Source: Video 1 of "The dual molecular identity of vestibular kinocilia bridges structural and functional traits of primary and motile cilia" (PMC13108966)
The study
The authors compare gene expression in cochlear and vestibular hair cells of adult mice, and examine the structure and behaviour of the kinocilium, the single microtubule-based cilium attached to the actin-rich stereocilia of the vestibular hair bundle. They use sequencing, immunostaining, electron microscopy and live imaging.

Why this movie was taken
It is part of the live imaging of freshly dissected bullfrog (Rana catesbiana) inner-ear sensory epithelium. The results text says the tissue is crista ampullaris (semicircular canal); the methods describe saccular macula in frog Ringer solution, so the exact organ is uncertain. Imaging is transmitted-light DIC with a 60x objective and a camera, at room temperature. There is one panel, with no fluorescent marker, and no stimulus or drug is described. No clock, scale bar or labels are visible in the frames supplied. A related figure gives 15 frames per second, but the paper does not state that this applies to the movie file.

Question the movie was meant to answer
How do the kinocilia and hair bundles of these excised hair cells behave over time, and do cells differ from one another?

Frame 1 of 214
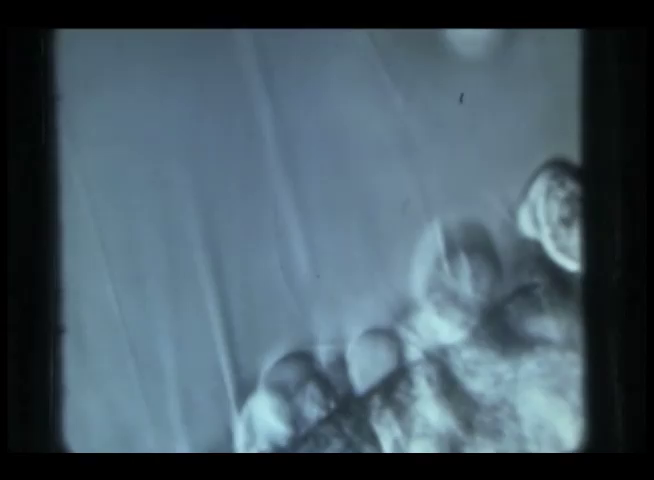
The sensory epithelium of a bullfrog inner ear is seen roughly edge-on, its hair cells and supporting cells forming the dense, granular tissue, with long, slender processes reaching far into the fluid above it. These processes are probably kinocilia, alone or with the tall stereocilia beside them; their great length suits a crista, where bundles normally project into a gelatinous cupula, which I cannot make out here.

In a vestibular hair cell, the microtubule-based kinocilium stands at the tall edge of the actin-filled stereocilia and links them to the overlying matrix. Head movement deflects the bundle; deflection toward the kinocilium tightens tip links, opens transduction channels and depolarises the cell. The kinocilium is usually regarded as a passive coupler, although spontaneous bundle oscillations are known in frog saccular hair cells and kinociliary beating has been reported in some vestibular preparations. With no stimulus described, the movie can test whether any bundle moves by itself, and whether its neighbours do the same.

The tissue has kept its projecting processes, but smooth, rounded domes bulge from its surface, probably membrane blebs or swollen cells stressed by dissection. A pointed, split structure over one dome may be a shorter bundle. A single frame cannot show whether anything is beating.

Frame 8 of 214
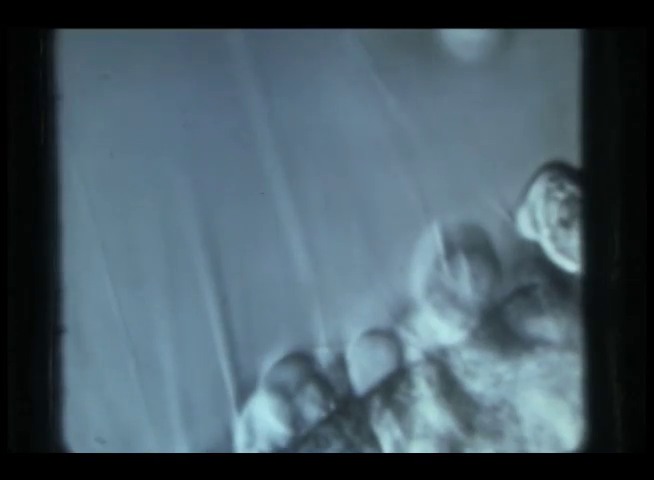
One hair cell, rooted in the gap between the two smaller domes, appears to bring a long kinocilium back toward upright. At the start its thin shaft is bowed away from the large dome; it is then lost from view for about three frames, and by now a short lower piece stands nearly upright above the same gap. The base does not travel, so this is a change of angle and bend in one process and not a cell being carried along.

The pointed bundle by the large dome holds its angle and position, and the long processes on the other side of the tissue stay almost straight and in place. Bulk flow or drift should have moved them too, which makes fluid a weak explanation. A kinocilium driven by its own motors or by oscillation of the bundle beneath could both produce a single swing of this kind, and a shaft tilting through the focal plane would also vanish briefly. Active beating would need repeated, returning strokes.

The rounded domes neither grow nor retract, so if they are blebs, they are stable on this timescale.

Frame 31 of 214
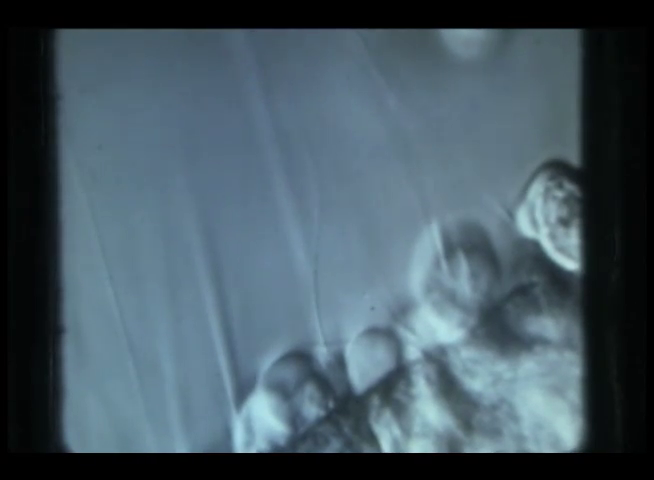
The same hair cell sends its kinocilium through one full excursion. From near upright the shaft moves steadily outward over about fourteen frames until it is bowed well away from the large dome; it then fades, and about seven frames later it stands nearly upright again over the same base. As the bowed arc fades, a faint lower piece shows briefly on the large-dome side of the foot, so the return probably carries the lower shaft past upright before it settles.

This is the returning stroke that was missing before, and it weakens drift or flow as an explanation, since the pointed bundle and the long processes on the other side of the tissue hardly move. The shaft curves along its length, which probably reflects dynein sliding the microtubule doublets of its axoneme, as in motile cilia. Spontaneous bundle oscillation from below, driven by transduction channels and myosin motors, is still possible: it would mostly pivot the base, but fluid drag could then curve a flexible shaft. The two bowed phases so far lie about twenty frames apart, too few to establish a rhythm, but these cells already differ in how much they move.

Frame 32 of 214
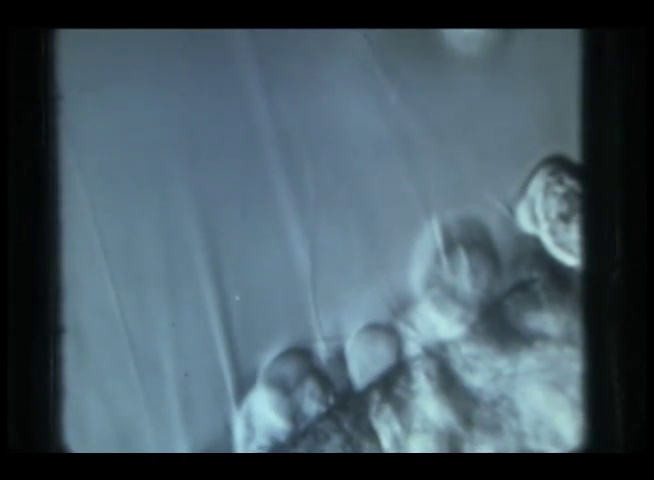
The mobile kinocilium between the two smaller domes moves slightly outward again. In the previous frame it stood nearly upright above a curved lower part; now its shaft lies a little further from the large dome, with the upper part shifting about twice as far as the part near the foot. That direction matches the earlier excursion, so this is probably the early part of a second outward stroke, driven by the axoneme or the bundle below. One small step cannot show a rhythm or separate those two sources.

The domes and neighbouring tissue jump together by a small amount in this one step, and the pointed bundle keeps its shape and angle relative to its dome. That shared shift belongs to the whole preparation or to a join in the recording, not to any bundle, and the kinocilium still moves relative to the tissue once it is allowed for.

I earlier suggested that the pointed bundle might be short, but a faint process lines up with its tip and runs far into the fluid, so it may carry a long kinocilium, which does not visibly swing here.

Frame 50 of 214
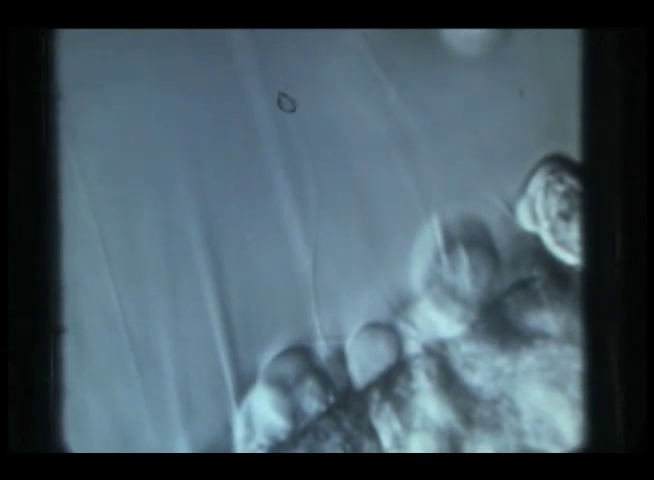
The hair cell between the two smaller domes swings its kinocilium through a second large excursion, so the movement is repeating rather than a single twitch. The shaft becomes hard to follow, reappears bowed far away from the large dome, fades again and by now is back near upright over the same base. Its fading could mean that it sweeps too fast to be captured sharply or leaves the focal plane. Two excursions suggest beating but do not give a frequency.

At the extreme, the lower shaft leans strongly while the upper part turns back toward upright. A bend driven by axonemal dynein could produce this, but so could a bundle pivoting the base while fluid drag holds back the far end; the stereocilia are too unclear here to decide.

The pointed bundle on the large dome and the long processes nearby hold their positions. Bulk flow or tissue drift should have moved them too, so the activity probably belongs to this one cell.

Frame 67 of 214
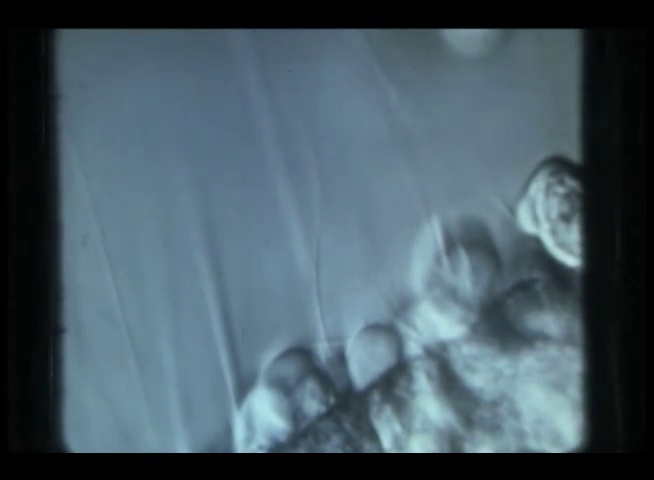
The same hair cell carries its kinocilium through a third large excursion, which strengthens the case for sustained, repeating movement. From near upright the shaft thins but can be followed outward until it is bowed far from the large dome, with the lower shaft leaning hard and the upper part curving back. It then drops out of view for about four frames and is now nearly upright over the same base. The bowed shape matches the last excursion, so the cell is probably repeating a stereotyped stroke rather than being jostled.

The two directions are unequal. Early in the return, while the upper arc is still bowed, a faint lower piece already stands on the large-dome side of the foot; a frame later it reaches higher. The base therefore probably reverses first and swings quickly past upright before the shaft settles. A bend spreading from the base by dynein-driven sliding would do this, although a pivoting bundle with a lagging shaft would give a similar order. Tilting out of focus may add to the fading.

The pointed bundle and the long processes on the other side of the tissue remain still, so neighbouring cells continue to differ.

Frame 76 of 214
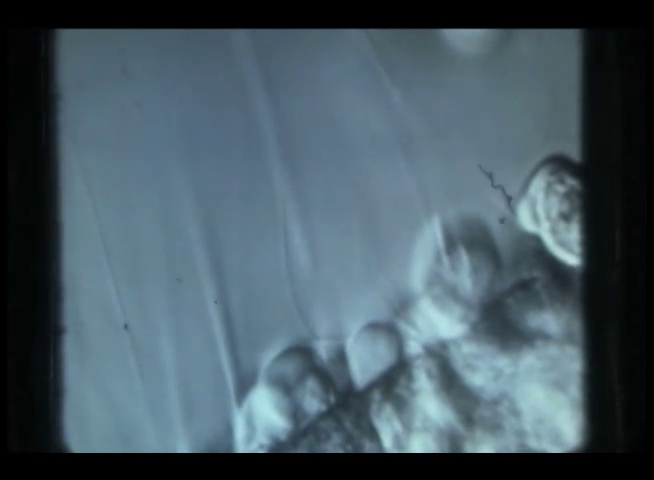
The active hair cell between the two smaller domes sends its kinocilium into a fourth outward swing, and this frame catches it bowed. The shaft at first creeps outward from near upright, then roughly doubles its speed, becomes faint, and reappears leaning strongly away from the large dome with its upper part turned back toward upright. The outward stroke is therefore one continuous movement that starts slowly, without a full stop near upright, and its shape matches the earlier excursions.

The steep bend lies low on the shaft, close to the tissue. Dynein-driven sliding could bend the axoneme there, and so could a pivoting bundle while fluid drag holds the far end back. The pale structure at the shaft's foot shifts little, which mildly favours bending within the kinocilium, but I cannot be sure that it is the stereocilia.

The pointed bundle on the large dome and the long processes on the other side of the tissue stay put, so the activity remains confined to one visible cell.

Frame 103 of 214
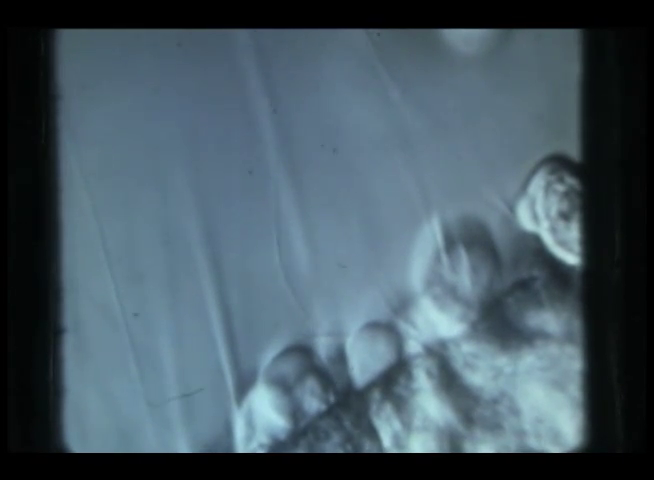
The active hair cell brings its kinocilium back from the fourth excursion and sends it out on a fifth, and the two directions are clearly unequal. The bow breaks up from its lower end, a faint lower piece shows on the large-dome side of the foot, and about seven frames after the bow the shaft is upright again; it then moves outward over some fifteen frames until it is bowed as far as before. A quick return and a slow outward swing resemble the asymmetric stroke of motile cilia. Bowed phases have recurred roughly every twenty frames, which is a tentative rhythm.

Asymmetry alone does not exclude the bundle, since spontaneous oscillations in frog saccular hair cells can also alternate slow and fast phases. Those are reported at 20-100 nm and mostly 10-80 Hz [PMC3313926], tilting a bundle by about a degree or less, whereas this lower shaft changes its angle by more than twenty degrees. That favours dynein-driven axonemal bending, though dynein is not shown here.

The pointed bundle and the long processes on the other side of the tissue stay still, so motility still differs between cells.

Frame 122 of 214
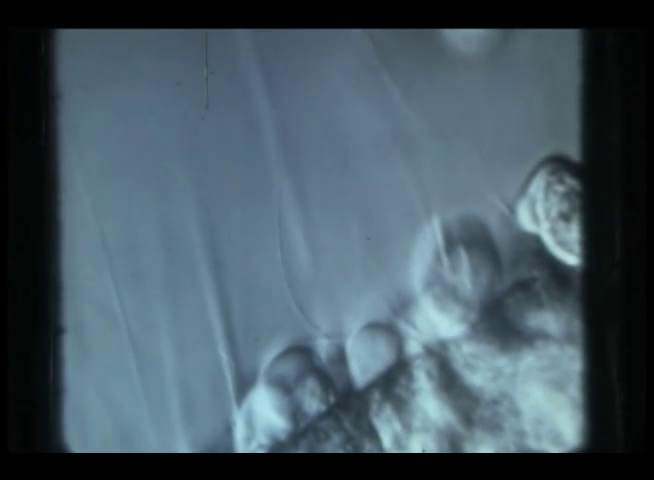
The active hair cell completes its fifth excursion and bows its kinocilium outward for a sixth, so the movement is sustained. The bowed shaft loses its lower part first, a faint piece shows on the large-dome side of the foot, and about seven frames after the bow the shaft stands upright over the same base; it then moves outward for at least ten frames into the curve seen now. The bowed phases lie about twenty frames apart, matching the tentative rhythm.

The faster return is repeated here, so the stroke is asymmetric in the same direction each time: slow away from the large dome, quick toward it. The shaft now curves smoothly, most steeply just above its attachment, while the pale structure at its foot barely moves. Mid-shaft is moving only slowly, so drag there should be small and a passive shaft should have partly straightened. The persistent bend therefore favours dynein-driven sliding within the axoneme, without proving it.

The pointed bundle and the long processes on the other side of the tissue remain quiet.

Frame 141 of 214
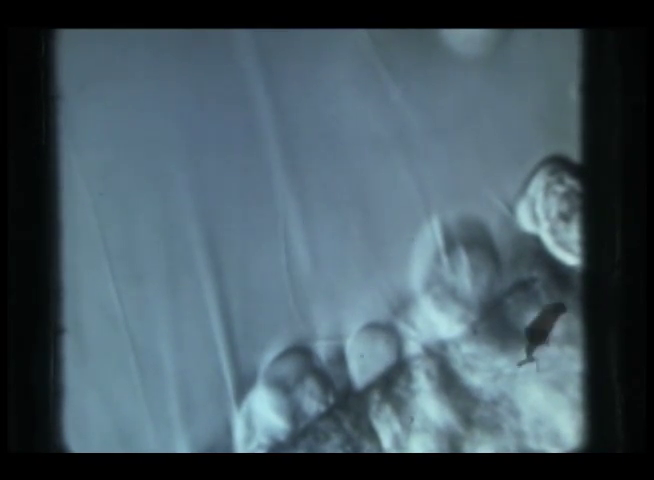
The active hair cell returns its kinocilium from the sixth excursion and starts a seventh, still without any described stimulus. The shaft keeps its outward bow for a few frames, its upper part still creeping outward while its lowest part already turns back. It then fades, a faint lower piece appears past upright on the large-dome side of the foot, and about six frames after the bow the shaft stands nearly upright. From there it moves outward without stopping and is now leaning well away from the large dome. The bend is shallower and the shaft fainter than at the last extreme, so the stroke is probably still under way.

The base thus reverses while the upper shaft is still finishing its outward movement. Reverse bending that begins at the base and spreads outward is what dynein switching sides in an axoneme would produce; a passive shaft trailing behind a pivoting bundle would also lag, but the pale structure at the foot again barely moves.

The cycle remains near twenty frames. The pointed bundle on the large dome and the long processes on the other side of the tissue stay still, so the difference between these cells persists.

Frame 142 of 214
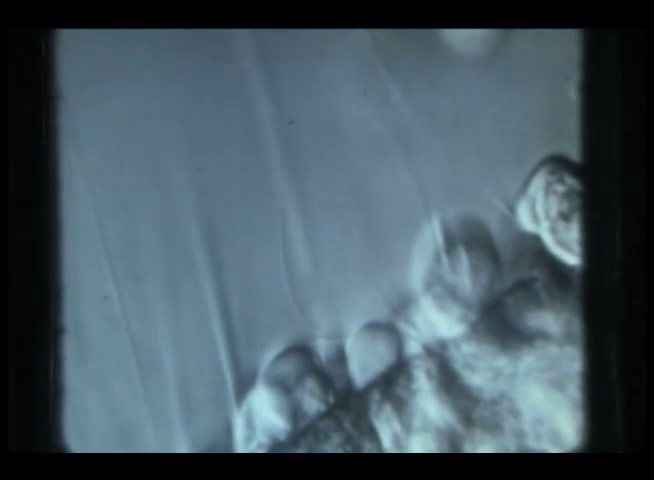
The active hair cell is probably still pushing its kinocilium outward in the seventh excursion. In this single step the lower shaft sits very slightly further from the large dome and curves a little more steeply just above its attachment, while the foot and the two flanking domes stay in place. The change is small and the shaft is faint, so I would treat it as consistent with a continuing stroke, not as proof of one. If real, it supports the earlier reading that the shallow bend in the previous frame belonged to an unfinished stroke, with curvature still building low in the shaft, as dynein-driven sliding could produce.

The pointed bundle on the large dome keeps its shape and angle, and the long neighbouring processes stay where they were. One step adds nothing about the rhythm, and these cells give no sign of being recruited by their active neighbour.

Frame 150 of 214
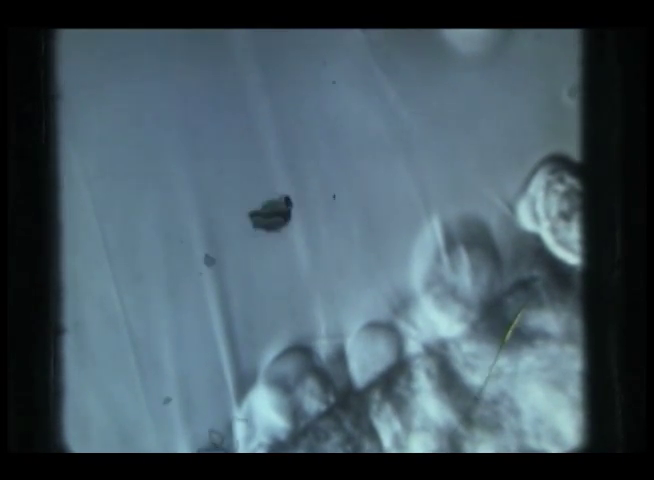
The active hair cell finishes the outward phase of its kinocilium's seventh excursion and sends it back. The shaft first holds its bow and creeps slightly further from the large dome, which supports the earlier reading of an unfinished stroke. It then breaks up, and within about two frames a faint lower piece stands past upright on the large-dome side of the foot. By now a short, near-upright piece shows above the same foot, so the return has happened, but the shaft's upper part cannot be traced.

The outward approach could be followed step by step, whereas the return crossed the whole arc in a few frames, as in earlier excursions. A fast reverse stroke that begins near the base would blur the shaft and carry the lower part beyond upright before the rest follows. Cilia driven by dynein often beat in three dimensions, so a path partly outside the focal plane is plausible too, though not shown here.

The cycle still fits about twenty frames. The pointed bundle and the long processes on the other side of the tissue remain still.

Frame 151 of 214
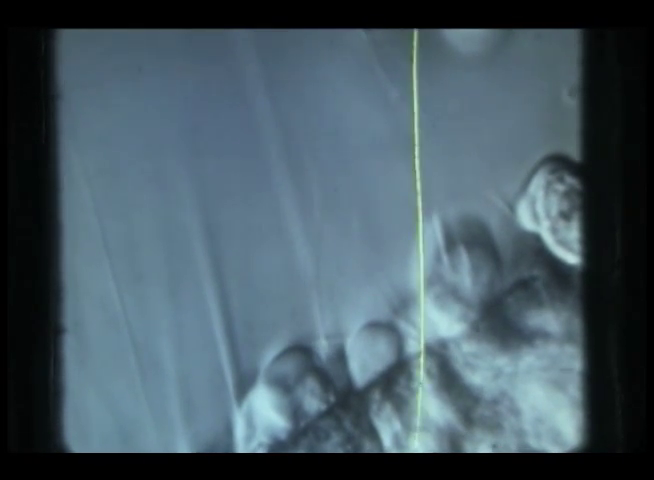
The active hair cell has its kinocilium near upright and is probably already sending it outward again. The shaft, only a short piece a frame ago, can be followed faintly far into the fluid above the same foot, almost straight, and its lower part lies a little further from the large dome than it did a frame ago. This supports the earlier inference that the seventh excursion had returned. The near-straight shape suggests that the low bend has largely relaxed, as expected if dynein-driven sliding has reversed since the bow, and the small step gives no sign of a rest at this position, though one step is weak evidence.

The pointed bundle and the long neighbouring processes keep their positions. The very bright line crossing both fluid and tissue was not there a frame ago and is a recording blemish, not another kinocilium joining in.

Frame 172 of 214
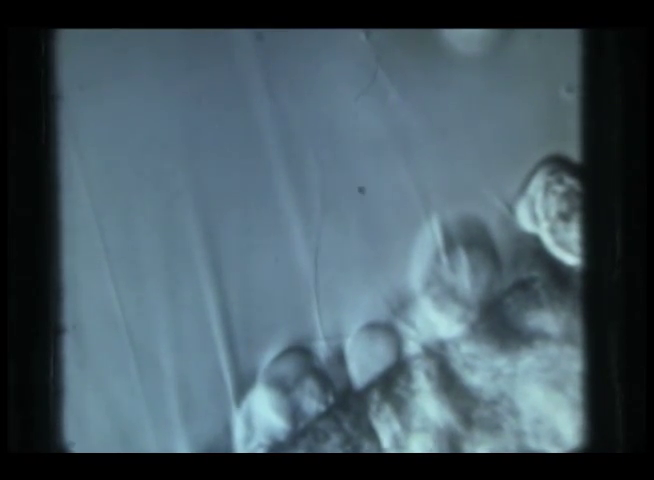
The active hair cell drives its kinocilium through an eighth excursion and is starting a ninth. The shaft moves outward into a strong bow away from the large dome, breaks up, shows briefly as a faint lower piece past upright on the large-dome side of the foot, and then stands upright. Since then it has been creeping outward, its lower part leaning while the upper part stays nearly vertical. In other cilia, dynein activity switches to the opposite side of the axoneme and that switch spreads from base to tip [PMC6249098]; a return that shows first near the foot fits this, though tilt through focus could contribute.

This bow comes only seventeen or eighteen frames after the last, so the rhythm varies somewhat but shows no sign of slowing. Every fifth stored frame repeats the one before, so the file has probably been converted from another frame rate and the cycle cannot safely be put in seconds.

The pointed bundle keeps its line. The far end of the long process aligned with its tip has, however, swayed slightly in step with the active cell's strokes, by about a tenth of the active shaft's travel. It is probably rocked by the fluid that the active kinocilium moves, but weak motility of its own is not excluded.

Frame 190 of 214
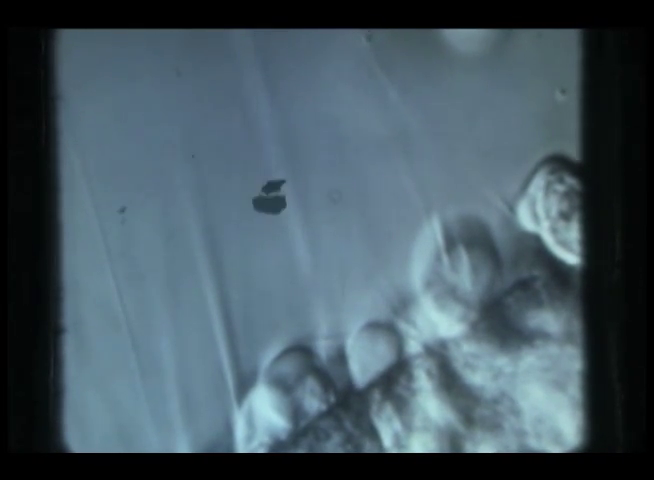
The active hair cell carries its kinocilium through the ninth outward swing, confirming the start suspected earlier, and is now well into its return. The shaft leans outward from low down while its upper part stays nearly vertical, fades, then reappears bowed far from the large dome with the upper part turned back toward upright. It is lost soon afterward, its lowest part first, and a faint streak then shows on the large-dome side of the foot, as in earlier returns.

As before, the outward swing can be followed in steps over many frames, whereas the bowed shaft disappears within two or three. A fast reverse stroke that starts low would fit an asymmetric, dynein-driven beat, with some movement out of the focal plane possible.

This bow comes about twenty-three frames after the last, a longer cycle than the one before, so the rhythm is loose, but the excised cell shows no steady running down. The pointed bundle and the long processes on the other side of the tissue remain still, which argues against fluid flow as the driver.

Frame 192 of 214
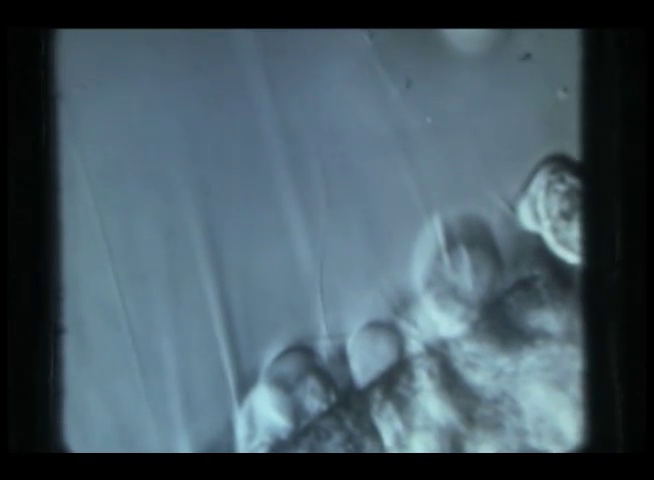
The active hair cell has brought its kinocilium back from the ninth excursion, so the return suspected a moment ago did happen. Above the foot it shows first as a short, near-upright lower piece and can now be followed far into the fluid. It leans slightly away from the large dome low down and turns vertical above.

Earlier returns ended the same way, lower piece first and more of the shaft one or two frames later, which suggests a stereotyped path. The lower shaft had just been on the large-dome side of the foot, so it is already moving outward as it comes into view, and the slight low lean is probably the first bend of the next stroke. The upper part following later fits a bend that spreads from the base, as dynein-driven sliding could produce, but a tilted shaft swinging back into the focal plane would also appear in this order.

The pointed bundle and the long processes on the other side of the tissue remain still.

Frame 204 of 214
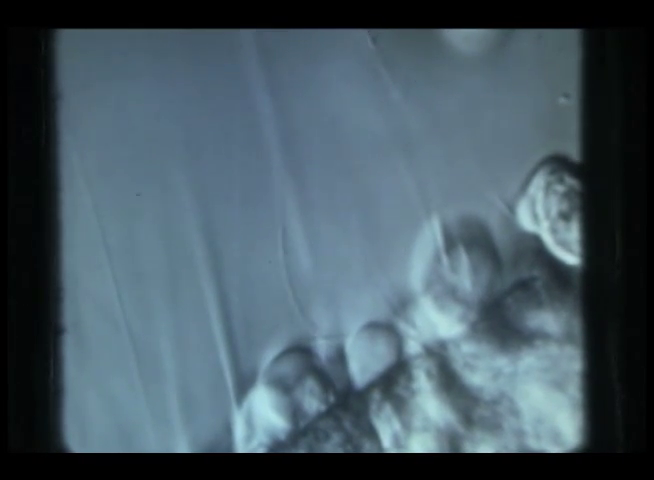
The active hair cell swings its kinocilium out for a tenth time, again about twenty frames after the previous bow, so the beat persists without visible slowing. The shaft creeps outward from near upright with a slight low lean for several frames, becomes faint for a few, can be picked up again already leaning, and is now strongly bowed away from the large dome with its upper part turned back toward upright.

The outward stroke again takes most of the cycle, slow at first, then faster, then slow as the bow forms. That gradual course supports a slow outward stroke paired with a quick return, not rapid switching between two held positions. Such inequality is common in motile cilia, where dyneins on one side of the axoneme bend it in one direction and those opposite bend it back, but which motors act here is not shown.

The foot barely shifts, and the pointed bundle and the long processes on the other side of the tissue stay still, so large movements remain confined to one visible cell.

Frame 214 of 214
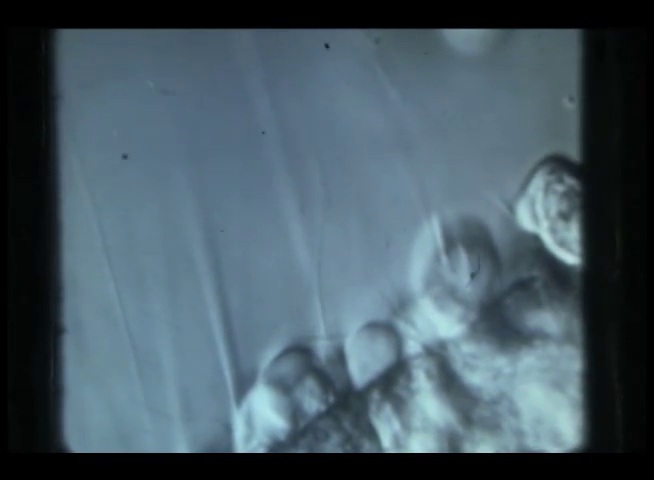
The active hair cell brings its kinocilium back from the tenth excursion and ends the movie with it near upright. The shaft first keeps its outward bow, creeping slightly further from the large dome, while its lowest part fades before the arc above. A faint lower piece then shows past upright on the large-dome side of the foot, and within about six frames of the bow the shaft is near upright, lower part first, and can be followed far into the fluid.

The same sequence has closed earlier excursions: the base reverses while the upper shaft is still bowed, swings quickly past upright, and the rest follows. This fits reversal starting low in the axoneme and spreading outward, as dynein-driven bending could produce, but tilting through the focal plane could give part of that order.

Ten similar excursions without a described stimulus, beside a still pointed bundle and long processes that at most sway slightly, indicate sustained motility in one visible cell. Whether the other cells lack motility, or are damaged or temporarily inactive, this movie cannot tell, nor does it identify the motor or show that such beating occurs under an intact cupula or otolithic membrane.

